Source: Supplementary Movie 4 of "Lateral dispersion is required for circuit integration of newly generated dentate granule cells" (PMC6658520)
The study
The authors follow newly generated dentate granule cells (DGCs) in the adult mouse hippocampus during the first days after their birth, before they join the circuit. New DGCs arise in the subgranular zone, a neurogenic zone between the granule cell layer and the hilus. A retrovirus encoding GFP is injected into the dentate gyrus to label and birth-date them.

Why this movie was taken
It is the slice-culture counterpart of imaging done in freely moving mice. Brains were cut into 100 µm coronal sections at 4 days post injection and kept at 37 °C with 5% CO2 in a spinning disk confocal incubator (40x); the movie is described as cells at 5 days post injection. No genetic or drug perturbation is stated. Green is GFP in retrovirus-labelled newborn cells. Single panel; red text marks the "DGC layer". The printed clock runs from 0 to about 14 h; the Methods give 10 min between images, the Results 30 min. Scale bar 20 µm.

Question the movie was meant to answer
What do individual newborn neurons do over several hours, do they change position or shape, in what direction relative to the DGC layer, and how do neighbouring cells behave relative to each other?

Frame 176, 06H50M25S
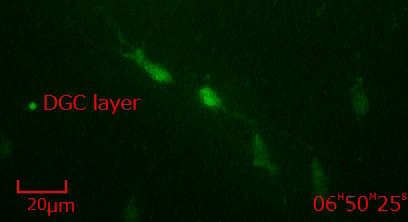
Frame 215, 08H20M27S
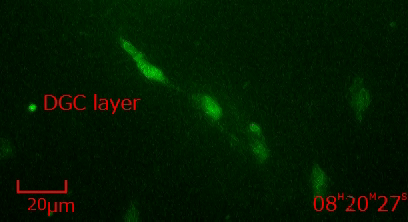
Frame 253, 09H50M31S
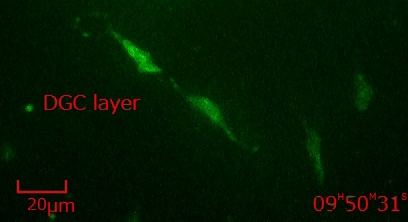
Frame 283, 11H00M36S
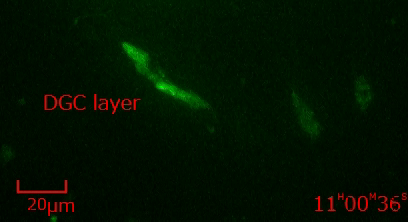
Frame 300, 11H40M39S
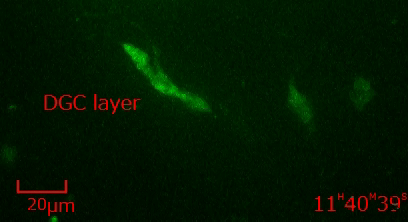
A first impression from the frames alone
A living neuroblast sends a process to its dying neighbour, then turns back once the remains are gone. Frames: a thin strand already runs from the partner to the front of the rear cell at about 6h40-7h10. After the rear cell becomes rounded bodies (8h-8h40), the partner builds a thicker, beaded backward process reaching close to them (8h40-9h30), and its cell contents bulge the same way. The last ball seems to shift about 2-3 µm toward the process before it disappears. At 9h50 a speck sits near the process tip, a few µm from where the ball was. By 10h20 the process is mostly lost, and the partner then moves the opposite way. Established: doublecortin-positive neuronal progenitors in adult neurogenic niches have been reported to engulf apoptotic neighbours, alongside microglia. Inference: the process may sense, clear or take a cue from the corpse, rather than only mark reversed migration. If so, one newborn neuron may pause its migration to handle a dead sibling. Reuse of the older trailing strand, and clearance by unlabelled microglia, remain strong alternatives.

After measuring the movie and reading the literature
Newborn neuron's rear process passes a dying neighbour
In one event, a newborn neuron put out a long rear process beside a neighbour that was breaking up; a similar process also appeared twice when no remains were present, so the movie does not show that it was reaching for or clearing the corpse.

What this movie cannot show comes first. Whether a young neuron senses or clears a dying sibling needs depth, a death marker, labelled microglia and several deaths. Here there is one death, one partner and one projected view.

The death itself is clear. The rear cell, cell 3 of Fig. 1g, stays elongated to 7:10, condenses, rounds at 8:00 and becomes two bodies by 8:20. The upper is scraps at 8:50; the lower ball is last seen at 9:30. Unequal bodies vanishing one after the other argue for fragmentation, not division.

The partner's rear process is real too. It was longest at 8:40, about 33 µm from the soma centre, but ran some 7 µm from the lower fragment's centre and ended beyond it. It then shortened while the ball remained. In the last image with the ball its bright tip was 13 µm away. The soma moved only 2-3 µm: a pause, not a reversal.

Is the process tied to the remains? A count gave a mixed answer. A process of at least 10 µm beyond the soma appeared in 6 of 10 images with remains, against 7 of 37 without. That favours a link, as do its onset about 30 min after rounding, the ball's 4.7 µm move toward the partner, and a speck joined to the process by a faint thread at 9:50. The partner's signal also rose as the ball vanished, though only 1.8 sd. But these are successive images of one episode. Counted as episodes, two of three lacked remains: one began before the neighbour rounded, and one, the longest at 30.8 µm, came at 13:00, over three hours after the remains had gone. That later cell may be the partner or its companion, as the two had been in close contact.

I infer normal process cycling beside a cell dying in culture as the likeliest account (about 72%). Use of the track left by the dead cell is a rival that needs no recognition. A true response is about 9-10%. How the remains were lost is untested; microglia are the reported phagocytes here, and the target of neuroblast phagocytosis is described as undetermined.

The paper says half its slice cells died, but Fig. 1g stops at 6:30, and neither its text passages nor its supplementary figures describe the process. The other four movies cannot test it. Z-stacks with labelled microglia, and backward processes counted with and without dying neighbours across many cells, would decide it.

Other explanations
A. Unlabelled microglia remove the remains (about 60% as the route of loss; compatible with the best explanation). For: reported as the phagocytes of dying newborn cells in this zone. Against: no marker; the ball's loss within 10 min could also be rupture or leaving the imaged volume. Dim haze at 12:00-14:00 cannot be identified.

B. Partner senses or takes up the remains (about 10%; uptake alone about 4%). For: 6/10 images against 7/37, ball movement, speck on a faint thread, 1.8 sd signal rise. Against: bypass path, 13 µm gap, process of equal length without remains, no cup seen; 1 event.

C. The gap or track left by the dead cell permits extension without recognition (about 15%). For: timing and shared axis. Against: strand before death.

D. Division (under 5%). Against: unequal, shrinking bodies vanishing separately.

E. Artefact of drift, bleaching or repeated frames (under 5% for the death). Background steady at 19-24 from 6:00 to 10:50. A focus shift remains possible for the last ball's sudden loss.

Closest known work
Nearest: PMC3977558 (opened), a review: ELMO1 knockout effects on neurogenesis were ascribed to reduced phagocytic activity of neuroblasts, but their target is undetermined and apoptotic newborn SGZ cells are exclusively phagocytosed by microglia in physiological conditions. Same niche and idea; no live event. Left as new: only one uncontrolled live sequence of a process beside a dying sibling. The original ELMO1 paper was searched for, not found, not read.
PMC6658520 (source, opened): same cluster, death in text, no process described.
PMC7044727 (opened): microglia degrade apoptotic newborn cells.
PMC3312890 (opened): migrating neurons touching corpses in culture died, and astrocytes engulfed; here the partner survives.
PMC5335612 (opened): processes of postnatally born granule cells extend and retract normally; older cells, slower sampling, no corpse.

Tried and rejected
Signal transfer from ball to partner: 1.8 sd step, 6% over three images; not significant. Speck carried back to the partner: spots at 10:40 and 11:00 cannot be linked across gaps. Microglial shadow by smoothing: only unidentifiable dim haze. Left-speck drift tracker failed, so the right cell was used. Low-threshold tips merge with the bodies at some times and were not used there. Equal frequency of the process with and without remains: not found; it was more frequent with remains, so I no longer argue from frequency.

